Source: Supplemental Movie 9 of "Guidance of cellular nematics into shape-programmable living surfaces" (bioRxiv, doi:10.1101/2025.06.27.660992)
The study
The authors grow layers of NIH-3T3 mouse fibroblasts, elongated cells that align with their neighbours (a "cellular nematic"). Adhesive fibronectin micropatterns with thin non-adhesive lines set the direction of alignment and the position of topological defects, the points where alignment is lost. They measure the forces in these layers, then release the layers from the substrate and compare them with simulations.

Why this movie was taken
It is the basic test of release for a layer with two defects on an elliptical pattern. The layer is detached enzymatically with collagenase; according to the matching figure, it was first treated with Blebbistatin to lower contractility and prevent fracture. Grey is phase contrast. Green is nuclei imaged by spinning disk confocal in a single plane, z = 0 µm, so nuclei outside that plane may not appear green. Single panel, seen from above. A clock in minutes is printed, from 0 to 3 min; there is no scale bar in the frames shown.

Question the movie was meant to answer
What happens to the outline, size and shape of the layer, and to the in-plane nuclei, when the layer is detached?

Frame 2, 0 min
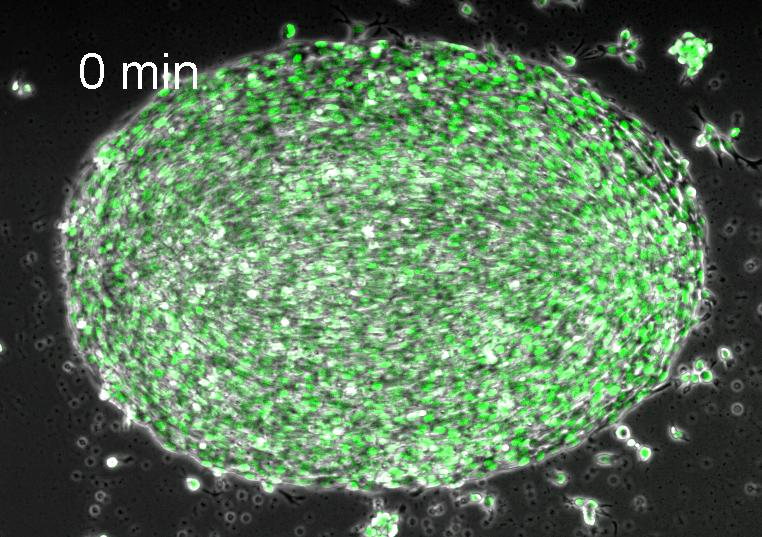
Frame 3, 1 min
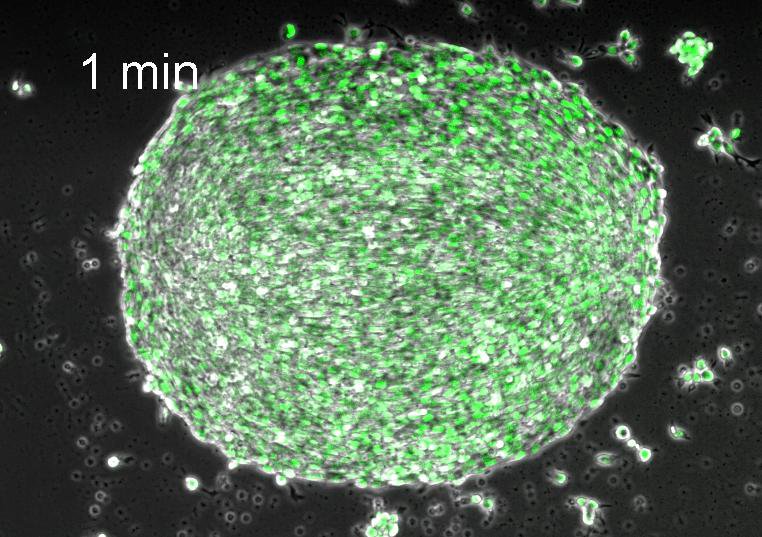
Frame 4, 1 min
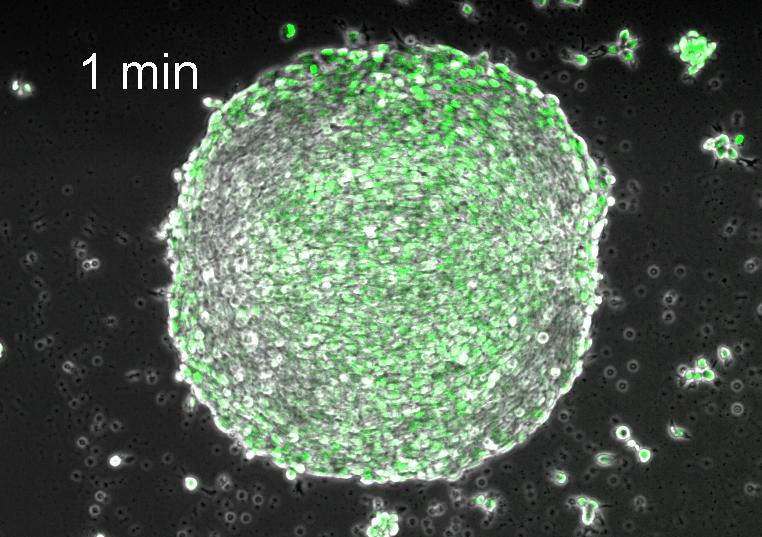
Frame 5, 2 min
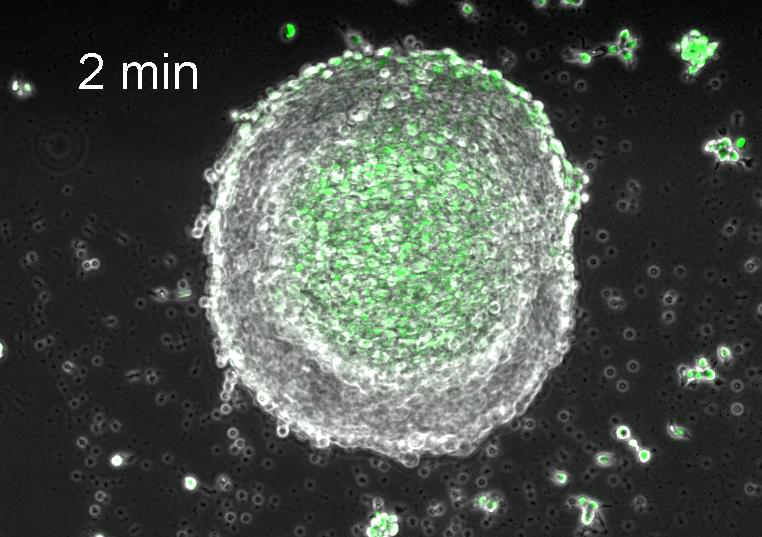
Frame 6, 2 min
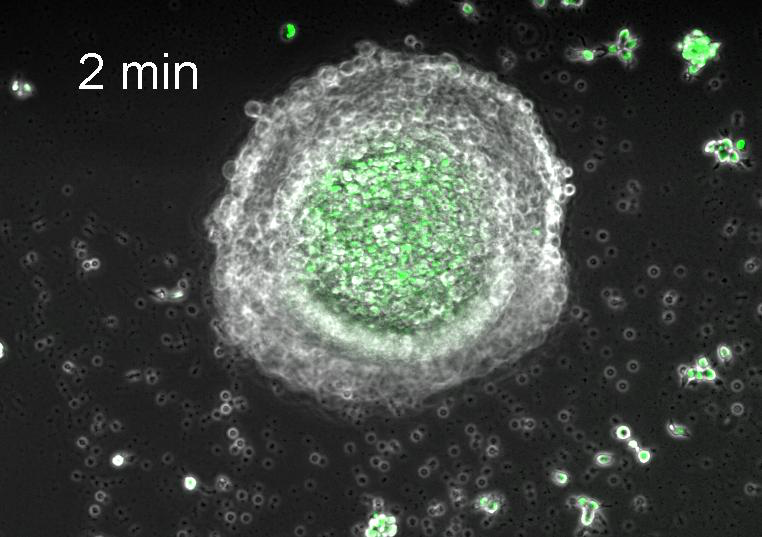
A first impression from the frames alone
Bending starts as a lifted annulus behind a still low rim, first at the defect-bearing ends. Seen: nuclei disappear from the confocal plane in a crescent behind the left rim (frame 3), then also behind the right (frame 4), while rim and centre nuclei remain labelled and phase contrast shows cells throughout. The rim loses its nuclei only later. Inference: the sheet first buckles as an arch or blister between two low regions, then the rim flips up to make a cup. This differs from simple edge-first curling. It could reflect the expected +1/2 defects, or end compaction against an attached centre.

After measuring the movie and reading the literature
Freed cell sheet lifts just behind its edge
In the one oval cell sheet filmed with labelled nuclei, a band just inside the border left the bottom focal plane before the border itself did, starting at the left end and spreading nearly all round within about half a minute, before the sheet became a bowl.

What is missing comes first. No height was measured in these frames, only one layer has the nuclear plane, and this pattern cannot separate defects from the ends of the oval. The shape is therefore inferred and the cause untested.

A freed oval fibroblast sheet with two +1/2 defects shortens along its long axis and becomes a bowl. The first reader saw nuclei leave the z = 0 plane in crescents behind the rim. This holds in the pixels. Of 16 sectors, none shows a gap between a labelled rim and a labelled interior in frame 2, 3 do in frame 3 (all left), 13 in frame 4 and 5 in frame 5, when most of the rim has also left the plane. Other thresholds change the counts (10 and 9 in frame 4) but not the pattern. At the left the band falls to 0.00 in frame 4 while rim and interior stay at 0.40 and 0.46. Three of four debris items keep their green and the grey level in the gap matches the centre, so drift and masking are unlikely.

The ends-first part is weaker. Only the left end clearly led; the right opened together with the oblique sectors.

The best reading is an arch: the sheet buckles behind a rim that slides inward while still low, then the rim folds up. Thickening is less likely, because the thicker middle of such layers, about 25 um against 5-10 um near the margin, keeps its label here. A folded flap is hard to exclude from above.

In phase movies, a blurred band behind a sharper rim appears at some time at all 4 ends of two layers (S13, S15), but in 7 of 16 end readings, and never in 16 top or bottom readings. Some readings show a blurred rim instead. The 90-degree layer (S19) gives 0 of 16, including at its defects, which speaks against a defect cause. S11 shows an inset line by eye. Tracking cannot place the band relative to the cores: 2 of 4 core placements fall in the gap, with 13-15 px error for two of them.

The paper already states localized compression, buckling and then edge folding. Its Fig. 5E-F icons draw a hanging lip, and Fig. 7C shows a profile peaking inside the edge for another pattern. Fig. S8 gives no rim profile. The nearest other study opened, on peeled fibroblast sheets, reports edge-started peeling and random rolling. What is left as new is the timed three-zone nuclear pattern in one layer, and its difference from the edge-up path of the two-defect simulation. Fast z-stacks through the first two minutes would decide.

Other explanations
(a) Thickened tissue whose nuclei sit higher over a flat base, about 17%. For: the ends compact most. Against: Fig. S6 gives layer height about 5-10 um near the margin and about 25 um in the middle (profile across the short axis), and the thicker middle keeps its label; the label loss is complete. Not excluded without z-stacks.
(b) Rim folded over or under, so low rim nuclei belong to a flap, about 12%. For: S13, S11 and Fig. 6A at 10 min show flaps outside a fold line; blurred rims in S13 and S15. Against: in Movie S9 frames 3-4 the outermost cells are sharp and labelled.
(c) Rim rises first, about 3%: contradicted by frames 3-4 of this layer, though S19 loses detail at the edge first.
(d) Drift, bleaching or overlay masking, about 3%: three of four debris items constant.
Cause of the order (separate question): defects, outline ends, fastest contraction or uneven enzyme release. Undecided; left before right favours uneven release as a contributor.

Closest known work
Nearest is the source preprint: it has buckling followed by edge folding into a bowl. Left as new: the timed three-zone nuclear pattern in one layer.
PMC13274700 (passages opened), Actuation of Cell Layers in Three Dimensions: same NIH-3T3 sheets, patterned alignment and programmed curvature after detachment; peeling starts at an edge or corner and edges 'tend to roll randomly'. Differs: mechanical peeling over 5-25 min; no lifted band behind a low rim in the passages read.
PMC6018151 (passages opened), actomyosin sheets: contraction starts at the boundary, buckling at the periphery. Differs: cell-free gel, folds perpendicular to the boundary, no alignment pattern.
PMC5931581 (abstract only): detached sheets curl into spheroids under shaking.
Four searches found no report of this sequence.

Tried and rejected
Rejected: global focus drift or bleaching, masking of green by bright phase, and rim-first bending in frames 3-4 of this layer. Withdrawn from the first version: that the band lies at or behind the defect cores and not ahead of them; the tracking error and the two core estimates do not allow it. Also narrowed: 'ends first' to 'left end first'. The first-version phase measure for S19 was cut short and has been rerun.

